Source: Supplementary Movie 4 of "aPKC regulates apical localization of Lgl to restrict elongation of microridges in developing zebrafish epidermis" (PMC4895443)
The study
The authors examine how cell polarity regulators, including the kinase aPKC, affect microridges in the periderm, the outermost layer of the zebrafish epidermis. Microridges are short, laterally long actin protrusions on the apical surface of these cells. Living, anaesthetised embryos are imaged in the dorsal head epidermis by confocal microscopy.

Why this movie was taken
It is part of the description of normal development, for comparison with aPKC-deficient embryos. The embryo is wild type (a figure legend describes the wild types at this stage as siblings of has/apkc mutants). Clones of peridermal cells express LifeAct-TagRFP, which labels F-actin, shown here in white on black. There is a single panel: a 100 x 75 pixel area cropped from Supplementary Movie 3 and enlarged 3.2 times. The period is 27-30 hours post fertilization, one frame per 12 min, 15 frames. No clock or scale bar is visible in the frames supplied.

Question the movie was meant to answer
What do individual microridges do over these hours in wild-type peridermal cells, and do their shape, number or arrangement change?

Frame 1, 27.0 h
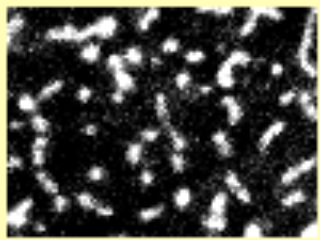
The periderm cell is at an early stage of building its apical surface, which carries a mixed population of actin protrusions: isolated puncta, probably pegs or very short ridges seen from above, among straight and curved rods. The cell faces the outside fluid with this surface, and LifeAct-TagRFP reports the F-actin packed into its protrusions. In other work on fish skin, a microridge is a laterally long membrane protrusion filled with networked, Arp2/3-dependent actin (PMC6704121). Peg-like precursors coalesce into ridges with the help of actomyosin contraction, while keratins enter only later, as ridges mature (PMC7535935). Mature ridges are thought to help retain mucus. aPKC, an apical polarity kinase, could influence this by controlling which proteins reach the apical cortex, so this wild-type cell sets the baseline for how ridges behave when the kinase is present.

Here most structures are short and separated by actin-poor cortex, and no long labyrinth of ridges has formed. Several rods lie end to end in a curved row, and a faint actin strand links two segments near the middle. These could be ridges joining, or one ridge breaking up; a single frame cannot distinguish them. The following frames should show whether units elongate, fuse, split or vanish, and whether their number changes.

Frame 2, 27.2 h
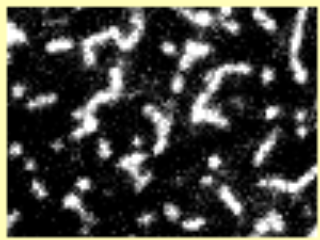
The periderm cell is rebuilding its ridges within a single 12-minute interval, so these protrusions are dynamic actin assemblies rather than fixed folds. The C-shaped ridge and the short rod beneath it have apparently merged into one long hooked ridge. Nearby, the two segments joined by the faint strand are now a continuous curved ridge, which favours joining over break-up there. A long zigzag ridge also occupies an area that held mainly separate clumps and pegs.

The remodelling goes both ways: the thick ridge above the zigzag seems to have split into a short rod and a bent piece, and the curved row of end-to-end rods has thinned to scattered puncta instead of fusing. Some pegs and a straight rod near the hooked ridge persist, slightly displaced, so turnover is uneven. Probably local actin polymerisation bridges neighbouring ends while disassembly or tension cuts other links, though at this sampling I cannot trace every piece or exclude disassembly followed by regrowth.

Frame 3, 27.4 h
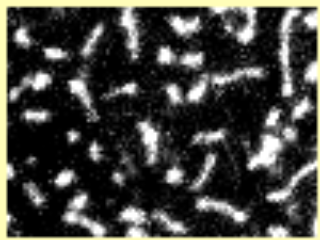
The periderm cell now breaks its longer ridges apart, so the joins made in the previous interval were not permanent. The hooked ridge is divided into a short thick rod, a thin rod continuing from it, and a separate piece where its lower arm lay. The two zigzag ridges have likewise given way to separate straight rods, and the curved ridge between them and the hook is shorter and straighter.

Joining continues elsewhere: two neighbouring pegs below the former hook have apparently become one thin rod, while the rod beside the hook has thickened into an irregular clump, perhaps by gathering nearby actin. Two long ridges farther to that side persist with altered curvature.

Fission and fusion thus coexist on one apical surface. The longest ridges are cut, yet pegs also become fewer and the typical protrusion is slightly longer, so the population converges on short rods from both ends rather than simply falling apart. Probably actin turnover opens weak points, especially at bends, and cortical tension may help separate the pieces; this movie does not test either. Disassembly followed by regrowth also remains possible.

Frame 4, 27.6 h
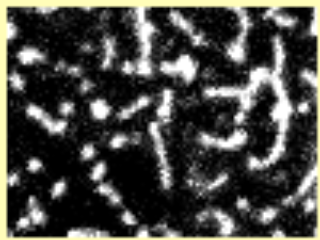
The periderm cell joins ridges on one side of the field, where it now carries a branched ridge rather than only separate rods. The rod near the long ridge meets another segment at a T-shaped junction. That segment arches over to the long ridge, which now continues into a hook where the irregular clump and neighbouring pegs lay. This fits the clump and pegs being incorporated, though fresh assembly between them could look the same. Two neighbouring thick pegs also appear to have fused into one club-shaped piece, and a short rod below the junction has become a longer, thicker curve.

Remodelling is uneven: the opposite side still holds mostly pegs and short rods, and one rod there may have condensed into a compact peg. Across the whole field pegs become more numerous while the largest structure grows, so joining on one side is matched by shortening or new pegs elsewhere. Probably branched actin polymerises between nearby ends, possibly helped by cortical contraction bringing them together; neither is measured here. Away from the branched ridge the pattern has changed so much that most identities cannot be followed across these 12 minutes.

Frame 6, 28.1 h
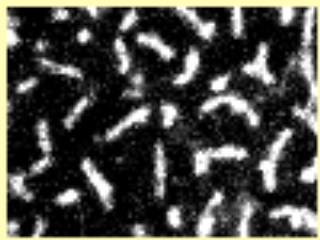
The periderm cell is redistributing F-actin among its protrusions: the longest ridge has broken up while pegs have joined into rods, leaving mostly short and medium ridges. The branched ridge was transient. Its linking arch first faded to a weak actin haze and the long ridge separated. The T-junction's side arm survived and is now a free, arched ridge, while the hook's lower arm became a short, kinked rod. Fading at the link suggests that local actin disassembly contributed, rather than tension alone.

On the opposite side, a row of pegs fused into a thin curved ridge, which then became a shorter, thicker, straight rod. This could reflect compaction or loss from its ends. The two central rods also joined briefly, then parted again. Joining is therefore reversible, and branching is not excluded, since a three-armed piece has appeared near the lost arch. Over these 24 minutes the summed ridge length stays about level while pegs become fewer and the typical protrusion longer, so the cell is probably recycling actin between sites and evening out its protrusions.

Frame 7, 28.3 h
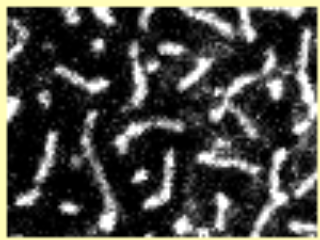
The periderm cell has swung strongly toward joining, so its ridges are longer across most of the field, including the side that earlier held mostly pegs and short rods. There, two separate rods now form one long, thin ridge, while nearby a thick rod and the neighbouring peg have apparently become a continuous arch. The long zigzagged ridge on the opposite side also looks like a rod that gained a neighbouring segment.

Actin is also being added without obvious fusion: a faint punctum has probably grown into a peg, and the thin central rod has gained a foot. Loss continues, since one rod has shortened and an arm of the free arch has dimmed while a new branched ridge connects beside it; the three-armed piece has been lost or absorbed.

Thin, sometimes dimmer joins suggest that local polymerisation bridges nearby ends, although redistribution of existing filaments is equally possible. Given the earlier reversals, this gain may not be stable.

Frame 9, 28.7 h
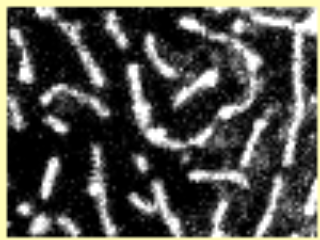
The periderm cell first broke its branched ridge apart, then linked rods end to end into the longest ridge so far. The branched ridge separated into a curved rod, a thin straight rod and an L-shaped piece, which confirms that the previous gain was partly unstable. About six neighbouring rods then appear to have joined within 12 minutes, forming a continuous S-shaped ridge that curves around a rod that stayed separate. Several joins are thin and dim between brighter stretches, so the ridge probably still carries the identities of its parts, with new actin bridging the gaps, although filaments redistributing from the rods could look similar.

Elsewhere, a curved rod and nearby peg have apparently become one long rod, and the ridge beside the S has straightened and lengthened to meet another at a junction. On the opposite side, pegs and short rods persist and one rod lost its lower segment. Joining therefore dominates but remains uneven, and cortical tension may be aligning the ends first.

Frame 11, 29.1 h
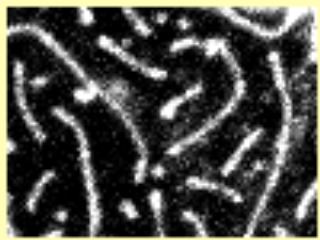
The periderm cell is exchanging segments between ridges rather than simply lengthening them. The S-shaped ridge first drew one arm into a Y-junction with the rest. That arm then parted from it, apparently taking the short tail, and joined end to end with the ridge above, making a ridge that rivals the S in length. The remaining part of the S persists as a hook. Its beaded stretches evened out at first, which suggests actin filled in most joins while another failed, but a bright clump with a thin, dim stretch beside it now interrupts an arm that was even 12 minutes earlier.

Other joins lasted: two ridges beside the hook became one long ridge within 12 minutes and stayed so, though its upper end freed itself from the junction there. On the former peg-rich side, the arch shortened and then joined the rod below. A transient T-junction between two rods separated, and a few pegs remain.

A bright clump and actin haze mark the new ridge's join, probably local assembly or incoming filaments. Clumps therefore appear both at a new join and within an established ridge. Net, the number of protrusions and their summed length barely change, which fits trading of segments, while most long ridges have smoother outlines.

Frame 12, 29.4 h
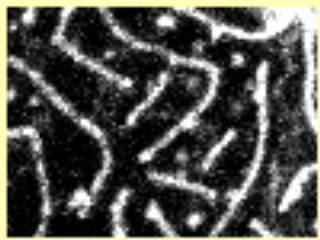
The periderm cell's apical surface spreads, and its ridges ride with it. The cell corner beside the field barely moves, but ridges near it glide away by about 7% of the field's width and those farther off by up to about 13%. In the full-field recording the cell's far border also moves outward in this interval, so the surface is probably stretched rather than merely drifting. Ridges keep their arrangement through this, which suggests they are anchored to a common cortex.

Fusion continues with little loss. The hook has linked at its upper end to the rod above, making one continuous ridge. The clump on the hook and the one at the new ridge's join have both flattened into nearly even lines, so local actin accumulations disperse within 12 minutes whether or not they mark a join. In other work, actin clusters form spontaneously within ridges and move along them (PMC10238495).

A neighbouring rod has probably joined the short piece above it at a sharp bend. On the former peg-rich side, a corner marks the old bend of the ridge made from the arch and rod, now tighter, rather than a clear new join. The long ridge there has lost its side peg, probably by absorption, while a clump now touches its lower end.

The central rod became longer and thinner without a visible partner, so stretching, redistribution or polymerisation can extend a ridge too. Several short rods and pegs remain unjoined.

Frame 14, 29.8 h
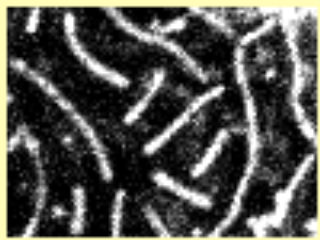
The periderm cell ends this interval still cutting and rejoining its ridges. The hook first smoothed, then broke at its tightest bend, leaving two straighter ridges with their ends close together. The thick arc beyond it, which lies just inside the cell's corner, opened, and one arm joined the free end of the neighbouring long ridge, so fission and fusion again exchanged a segment. The ridge that touched the clump lost its lower end, and a separate rod now lies where the clump was.

The sharp bend in the neighbouring rod rounded into a smooth curve within 12 minutes, so a tight bend can relax as well as break. Cortical tension or filament stiffness may straighten ridges and favour breaks at bends; neither is measured. Two short rods thickened, and a faint strand reaches from one toward the long ridge, possibly a starting bridge.

Since 27 h, the wild-type surface has gone from mixed pegs and short rods to fewer, longer, smoother ridges. Reversible joining is only part of this: summed ridge length has also risen by at least half, nearly all of it by 28.7 h, so ridges gained length before the later phase of trading segments at roughly constant total length.

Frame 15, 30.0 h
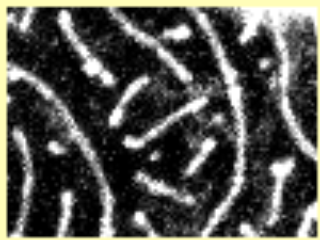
The periderm cell makes two more long ridges by joining ends, and one join again trades segments. The long ridge beside the short rods lets go of its upper arm, which remains as a stub, and becomes continuous with the neighbouring ridge whose end lay close to its bend. That bend disappears into a smooth curve, consistent with breakage at bends and straightening under tension, though tension is not measured. On the former peg-rich side, a long ridge joins the rod just beyond its end.

Loss continues among smaller structures. The faint strand I called a possible starting bridge has vanished without a join, its rod is shorter, and a neighbouring rod is thinner and dimmer. Small puncta have appeared nearby, probably new pegs or remnants of lost actin. The kinked ridge near the field's edge has also lost its shape, leaving a clump-headed rod.

Long ridges thus persist by exchanging parts, while pegs and short rods still turn over at 30 h.

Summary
The periderm cell builds its apical microridges by lengthening and rearranging small F-actin protrusions, reported by LifeAct-TagRFP. At 27.0 h its surface carries mostly pegs and short rods. By 27.2 h some have joined, but by 27.4 h most of these joins have broken. A branched ridge forms at 27.6 h and is gone by 28.1 h. From 28.3 h joining gains ground, and by 28.7 h about six rods have linked into an S-shaped ridge. By then the summed ridge length is about 1.6 times its starting value, after which it stays nearly level. From 29.1 h ridges mainly exchange segments. At 29.4 h the apical surface spreads and carries its ridges along. Bends break or smooth out at 29.8-30.0 h, leaving long, gently curved ridges beside a few rods and pegs.

In other work on fish skin, Arp2/3-dependent actin builds these protrusions and actomyosin contraction helps pegs coalesce (PMC7535935), although blocking myosin II in older larvae did not change ridge length (PMC4309568). Local polymerisation probably bridges neighbouring ends here, and tension may straighten ridges, but the movie measures neither. Lengthening therefore combines net gain of ridge length with reversible fusion and fission.

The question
Individual microridges join end to end, split, branch briefly, exchange segments, and sometimes extend or shrink without a visible partner. Their shape changes from pegs and short, irregular rods (27.0 h) to long, smooth ridges (29.4 and 30.0 h). Separate structures in the field fall by about half. Their arrangement changes less: several long ridges run side by side in places, but neither the evenness of spacing nor the alignment of neighbours rises steadily. The 27.6 and 28.3 h frames show the intermediate, reversible stage.

The movie answers the question clearly for this small area, but only partly for wild-type periderm in general. In the full-field recording the rest of this cell follows the same course, while several neighbouring cells still carry mainly pegs and short rods at 30 h. The field also drifts toward the cell's corner, 12-minute sampling hides some identities, especially at 27.4-27.6 h, and aPKC's role cannot be judged without the mutant.

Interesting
1. Ridges trade segments: one join often accompanies release of another (29.1, 29.8, 30.0 h), while total length stays level. Ends may compete for actin or be rearranged by shared tension. I am fairly confident of the exchange, not its cause. Imaging every 10-20 seconds with sparsely photoconverted actin would separate true transfer from regrowth.

2. Actin clumps appear at a new join and also within an established ridge, then even out within 12 minutes (29.1-29.4 h), while tight bends break or straighten. Clumps may be transient actin accumulations rather than a special sign of joining, and bends may be mechanical weak points. Confidence is moderate. Imaging Arp2/3 and myosin reporters, with acute inhibition and laser cuts at bends, would test this.

3. Ridges keep their arrangement when the apical surface spreads between 29.1 and 29.4 h, and some lengthen then. They may share one elastic cortex, and stretch may help extend them. Confidence is moderate for the spreading and low for its effect, from one interval in one cell. Tracking cell area with ridge length, then altering tension or cell shape, would test the link.

